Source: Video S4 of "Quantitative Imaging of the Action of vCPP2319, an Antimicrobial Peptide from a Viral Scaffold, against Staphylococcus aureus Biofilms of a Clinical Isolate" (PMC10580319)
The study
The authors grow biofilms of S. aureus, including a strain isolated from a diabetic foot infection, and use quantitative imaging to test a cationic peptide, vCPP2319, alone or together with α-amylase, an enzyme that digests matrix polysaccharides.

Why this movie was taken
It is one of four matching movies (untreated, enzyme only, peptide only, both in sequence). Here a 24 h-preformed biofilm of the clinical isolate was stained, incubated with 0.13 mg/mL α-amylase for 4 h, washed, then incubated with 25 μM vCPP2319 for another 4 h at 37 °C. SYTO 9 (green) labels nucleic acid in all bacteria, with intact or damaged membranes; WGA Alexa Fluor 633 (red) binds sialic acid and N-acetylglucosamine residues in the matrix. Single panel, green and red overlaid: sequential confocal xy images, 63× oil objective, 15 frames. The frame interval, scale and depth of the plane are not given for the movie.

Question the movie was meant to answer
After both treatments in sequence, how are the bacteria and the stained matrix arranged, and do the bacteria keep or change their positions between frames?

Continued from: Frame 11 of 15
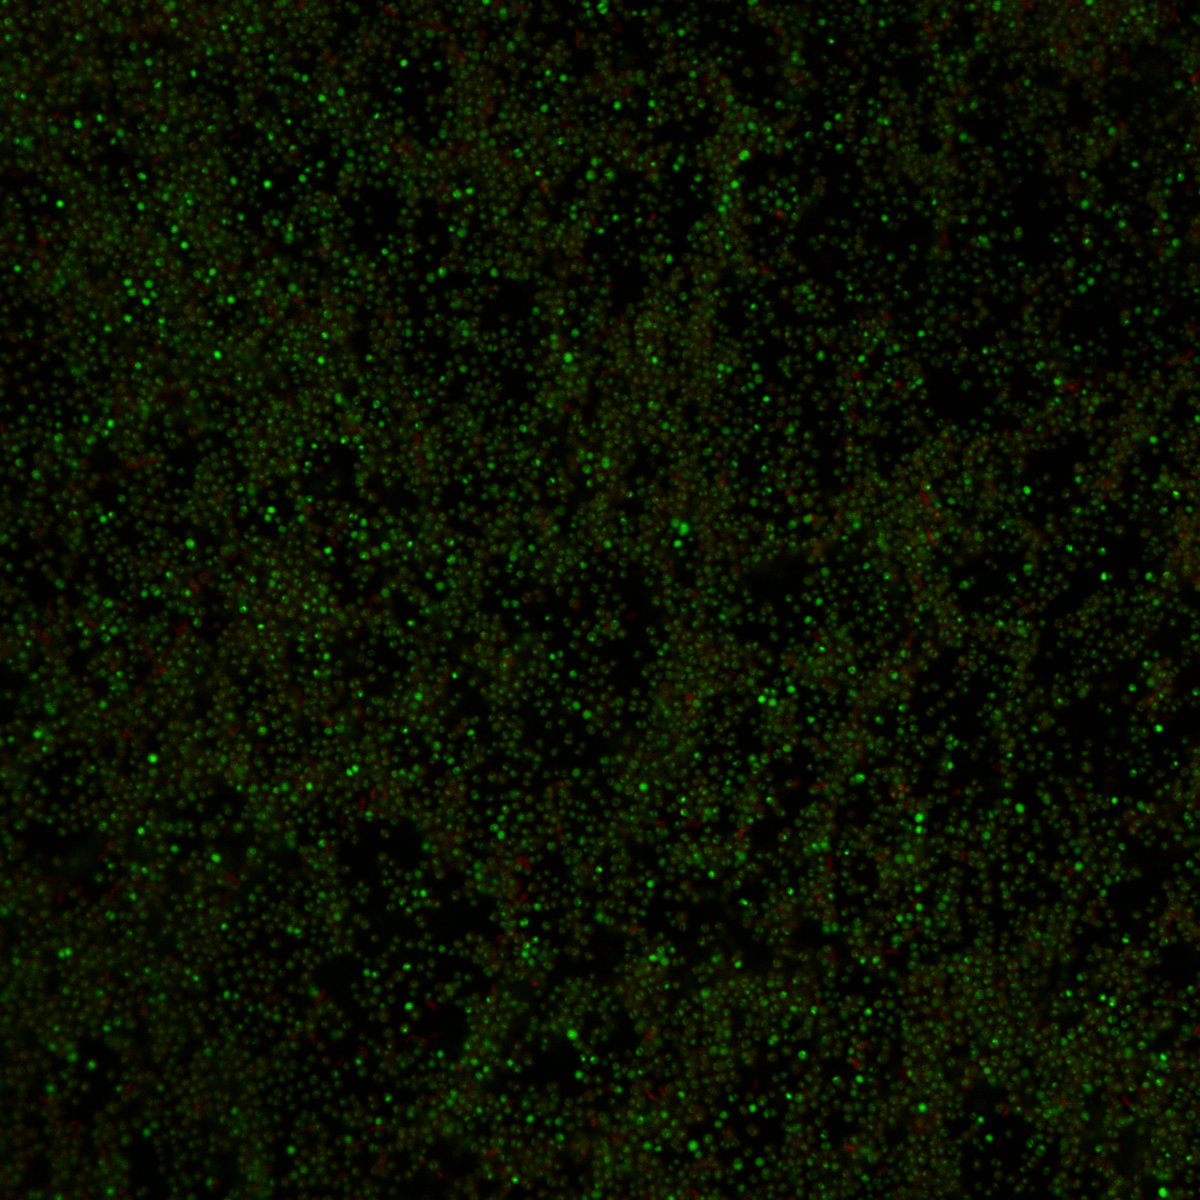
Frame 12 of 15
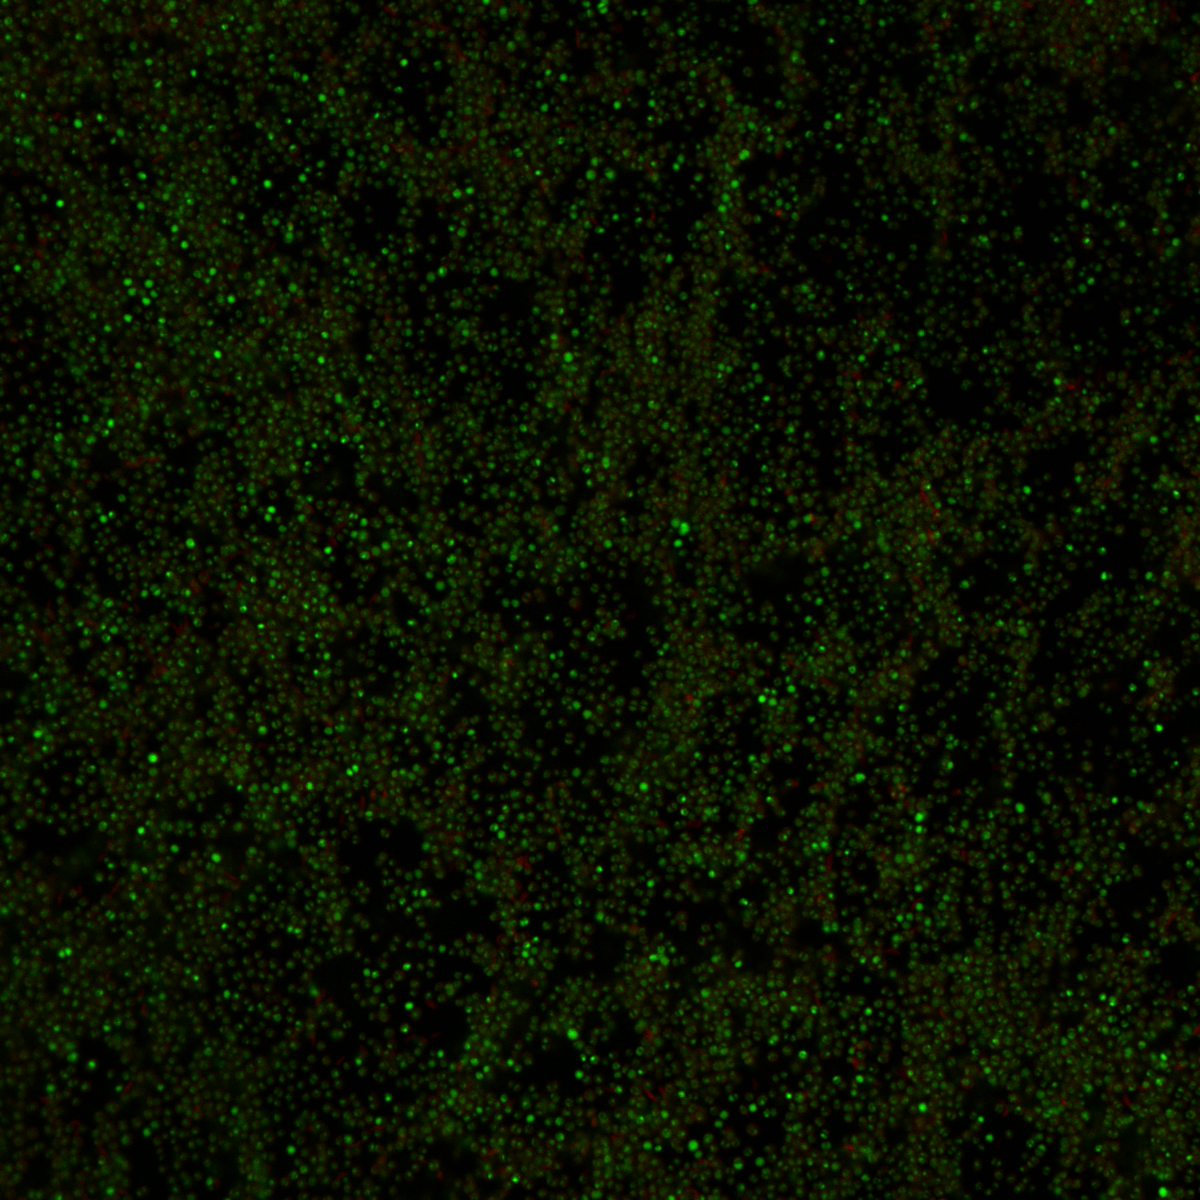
The cocci again keep their places. Around the open gaps, the same isolated cells, tight pairs and WGA-stained wisps stay beside the same neighbours, and no cell detaches or arrives. SYTO 9 signal recovers slightly across much of the field, so part of the earlier broad decline was reversible and came from focus rather than from loss of dye or nucleic acid. The few bright cocci that had been fading individually do not recover with the rest; one drops by about a quarter more in this single step while the cells around it hold steady.

At close range, many cocci show uneven SYTO 9 signal, with a brighter spot, crescent or two lobes inside a round outline, and this pattern largely persists. It probably reflects where the nucleoid lies, split by a septum in cells that were dividing; peptide-induced DNA condensation is another possibility, but these frames cannot distinguish them. If the pattern is real, its persistence suggests that the cocci are not freely rotating, which would mean they are held at more than a single flexible contact. The cells are near the resolution limit, so this is only tentative support for firm anchoring.

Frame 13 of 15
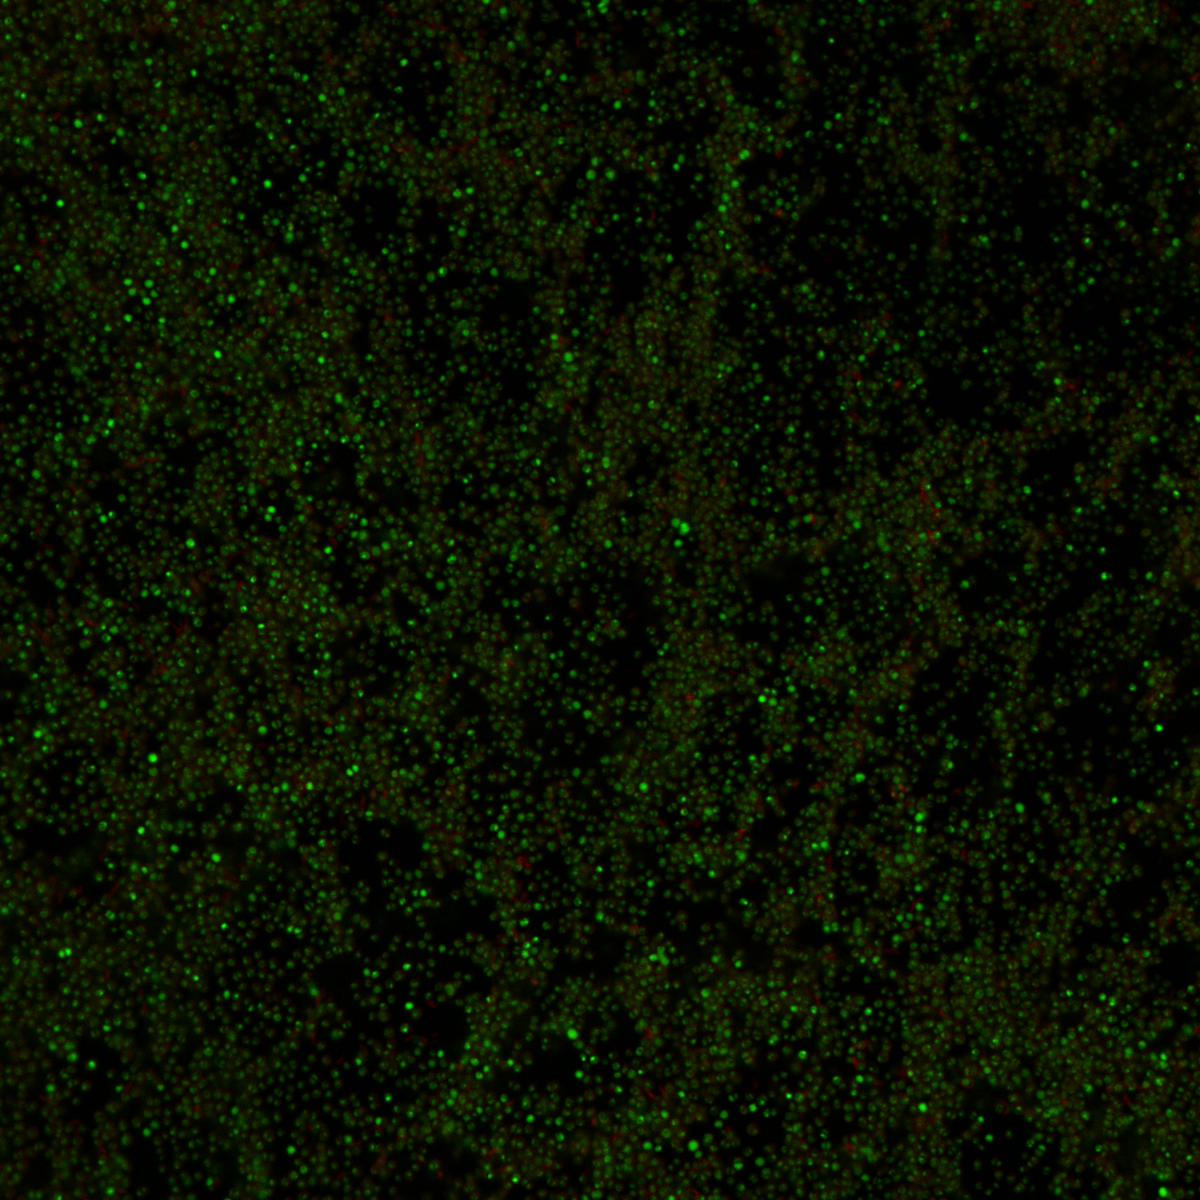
The cocci stay anchored through this interval: the tight pairs, the isolated cells inside the open area and the crowded cells along its border all keep their neighbours, and the WGA-stained wisps remain beside them. Overall SYTO 9 signal is steady, but the minority of fading cocci continue downward; two that were among the brightest cells at the start are now close to the level of their dim neighbours, still round and still in place. Once faded they resemble the common dim cocci, so some of those may have passed through the same change earlier, though this is a guess.

Such stillness needs no living metabolism. In S. aureus, many adhesins are covalently linked to peptidoglycan by sortase, and wall teichoic acids also help cells bind surfaces. vCPP2319, as a cationic membrane-active peptide, would probably leave much of that wall in place, so killed cocci could stay glued down as a residual scaffold. The movie fits this, but living, firmly attached cells would look the same, and only a viability marker could separate the two.

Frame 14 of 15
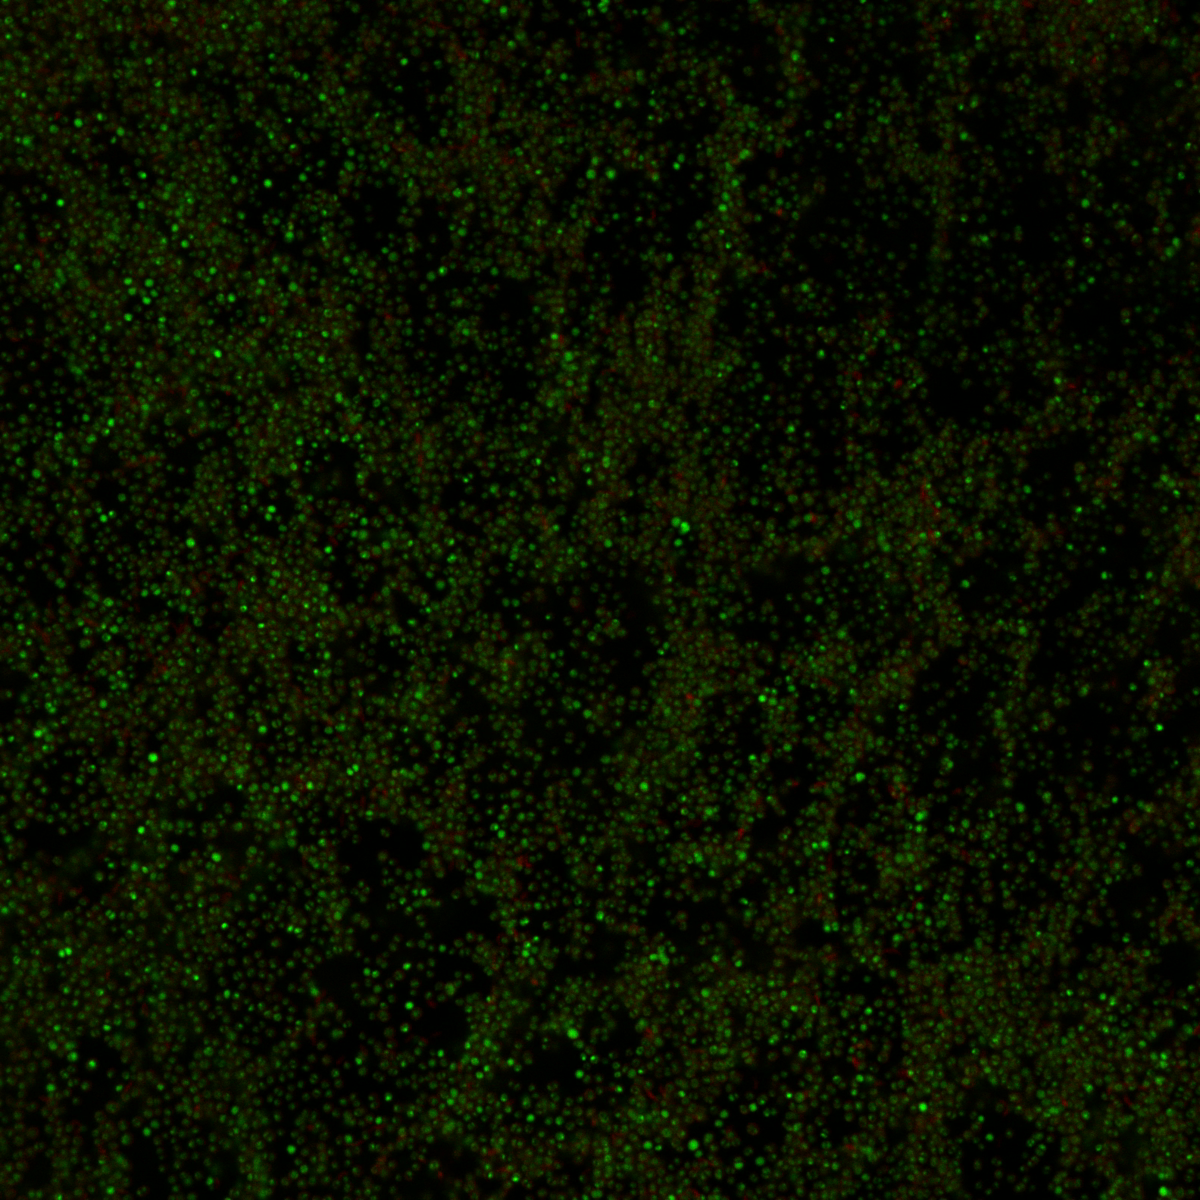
The cocci keep their attachments again: the bright pair beside the crowded band, the chain along that band's edge and the isolated cells around the open gaps all hold their spacing, and the stronger WGA-stained wisps stay beside the same neighbours.

SYTO 9 signal falls by about a tenth in the sparsest area, while cocci on the opposite side of the field become slightly brighter. Neighbours change together without moving and the two sides change in opposite directions, so this is a focus shift across a layer whose height varies, not lysis and not bleaching, which would only dim. Crowded bands beside the sparsest area lose less than the loose cells, so those loose cocci may lie at a slightly different height, perhaps as a thin layer near the surface beside thicker mounds. That would make some gaps part of the biofilm's relief rather than places where treatment stripped cells away, but only a z-stack could confirm it. The scattered bright cocci that have been fading by themselves continue to do so against this background.

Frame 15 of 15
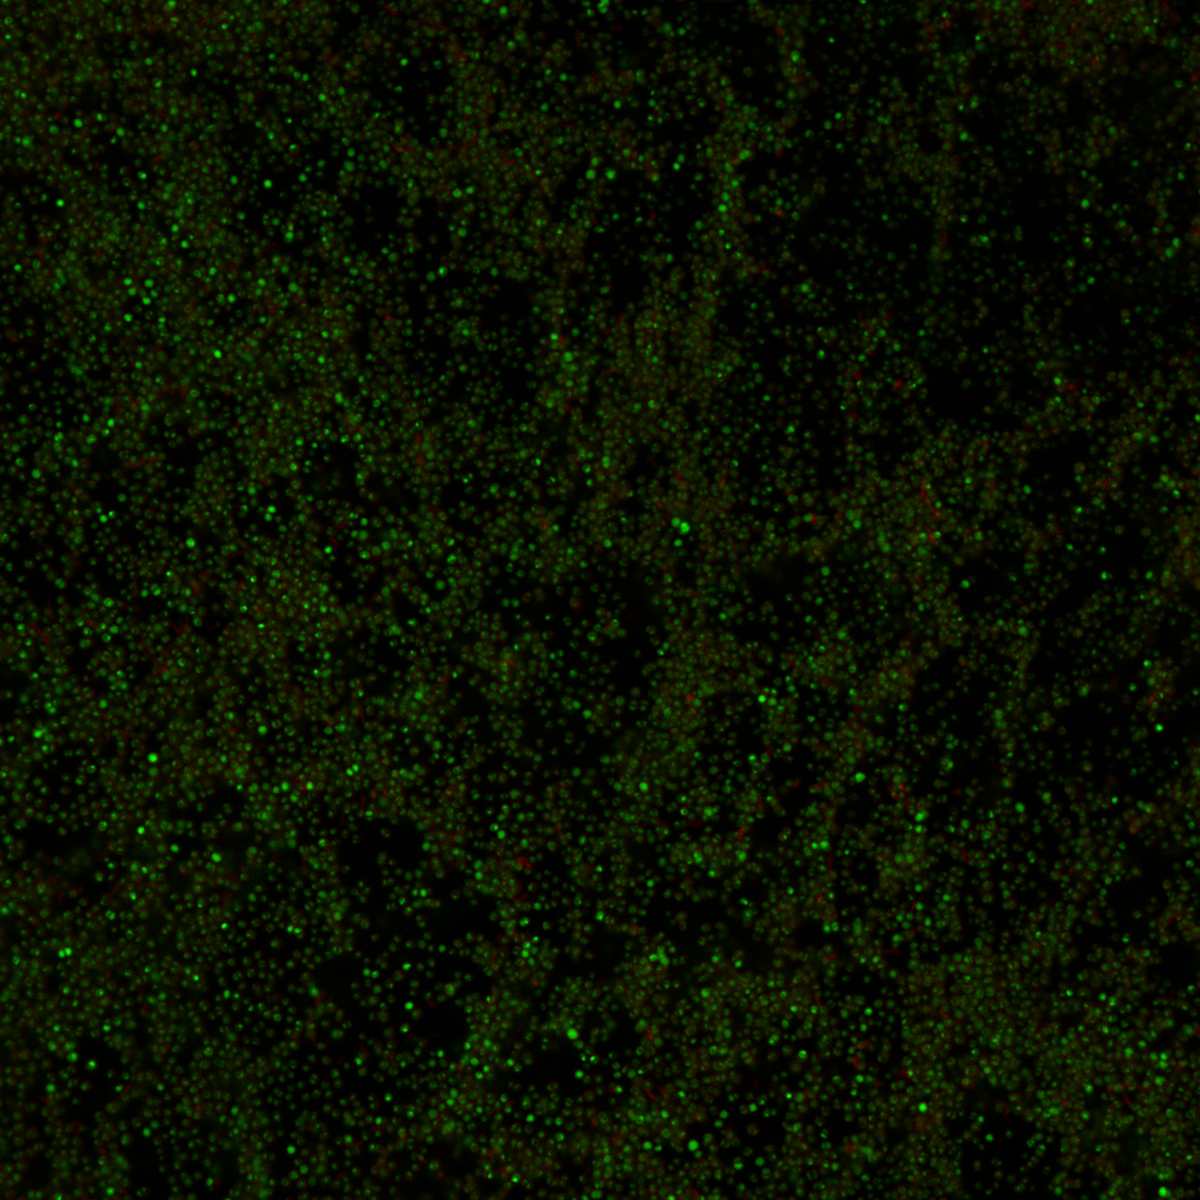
The cocci end the movie where they began: the bright cluster beside the crowded band, the looser pairs and the isolated cells around the gaps keep their neighbours, and the WGA-stained wisps stay beside them. About 98% of the bright cocci seen at the start are still found at their places. What remains after amylase and peptide is a patchy community of anchored cells, many rimmed by WGA, with sparse, discontinuous matrix between them and no visible dispersal during imaging.

A few gaps hold a faint, diffuse SYTO 9 haze without resolvable cocci, and it persists between these frames. It probably comes from cells above or below the plane, although extracellular DNA could contribute, so not every gap is empty space.

The one lasting change is in single cells: about 1.5% of the brighter cocci have lost at least half their SYTO 9 signal relative to their neighbours, at different times and without leaving. The matching untreated biofilm shows a similar share and the peptide-only one more, so the fading cannot be assigned to the peptide here. Stable positions show that the remaining cells are held, not that they are alive or that treatment failed; that needs a viability marker.

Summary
*S. aureus* cocci cannot swim, so a biofilm cell stays put only while adhesins, wall polymers or matrix (polysaccharide, protein, extracellular DNA) hold it against Brownian motion. Amylase was meant to loosen the matrix and cationic vCPP2319 then to attack the envelopes. After both, thousands of cocci remain in this plane, in crowded patches and sparser areas around cell-free gaps; WGA rims many cocci and marks short, scattered wisps. From frame 1 to 15 (real times unknown), about 98% of bright cocci are found again in place, wisps persist, and gaps neither fill nor widen. No detachment, division or bursting is visible. Broad SYTO 9 changes are small: bright cells weaken to about frame 11, partly recover at frame 12, and opposite sides of the field change in opposite directions by frame 14, fitting focus shifts with some bleaching. A small minority of bright cocci fade strongly one by one, from different times, while staying round and attached. The remaining cells are probably tethered, but dead cocci with intact walls could be held equally well.

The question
After both treatments, the bacteria form a patchy, discontinuous layer, with stained matrix reduced to cell rims and sparse wisps. They keep their positions throughout. The matching movies, assigned by file order, give this meaning. The untreated and peptide-only biofilms are also fixed, but in the enzyme-only movie cocci keep no more positions from one frame to the next than chance would give. If frame intervals match, loose cells would therefore have been obvious here. Either the later incubation left only firmly attached cells, or the peptide helped hold cells together, or the enzyme-only movie shows a plane farther from the surface; the movies cannot decide. WGA is much weaker here than in the untreated biofilm, but also in the peptide-only one, and display settings may differ. Viability remains untested, although in suspension vCPP2319 is bactericidal to *S. aureus* and kills within minutes (PMC5415599).

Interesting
1. Cocci are fixed after amylase plus peptide but mobile after amylase alone. Selective loss of loose cells, bridging of anionic cells or extracellular DNA by the cationic peptide, or a difference in plane could explain this. I am confident of the contrast, unsure of the cause. Imaging the same field through both steps, with z-stacks and a buffer-only second step, would separate these.

2. About 1.5% of the brighter cocci lose at least half their SYTO 9 signal relative to neighbours, some only after holding steady for many frames. Membrane leakage, dye displacement or light damage could do this. The fading is fairly certain; a similar share (1.3%) in the untreated movie and more (5.1%) with peptide alone leave its cause open. A membrane-impermeant dye with labelled peptide, at several light doses, would test it.

3. Many cocci show uneven internal SYTO 9 signal, as spots, crescents or two lobes. Nucleoid position, septation or peptide-induced DNA condensation could explain this. I hold it tentatively because the cells are near the resolution limit; uneven SYTO 9 within cells is also seen in *S. aureus* biofilms at super-resolution (PMC12284284). Super-resolution imaging with membrane and wall dyes, with and without peptide, would separate these.

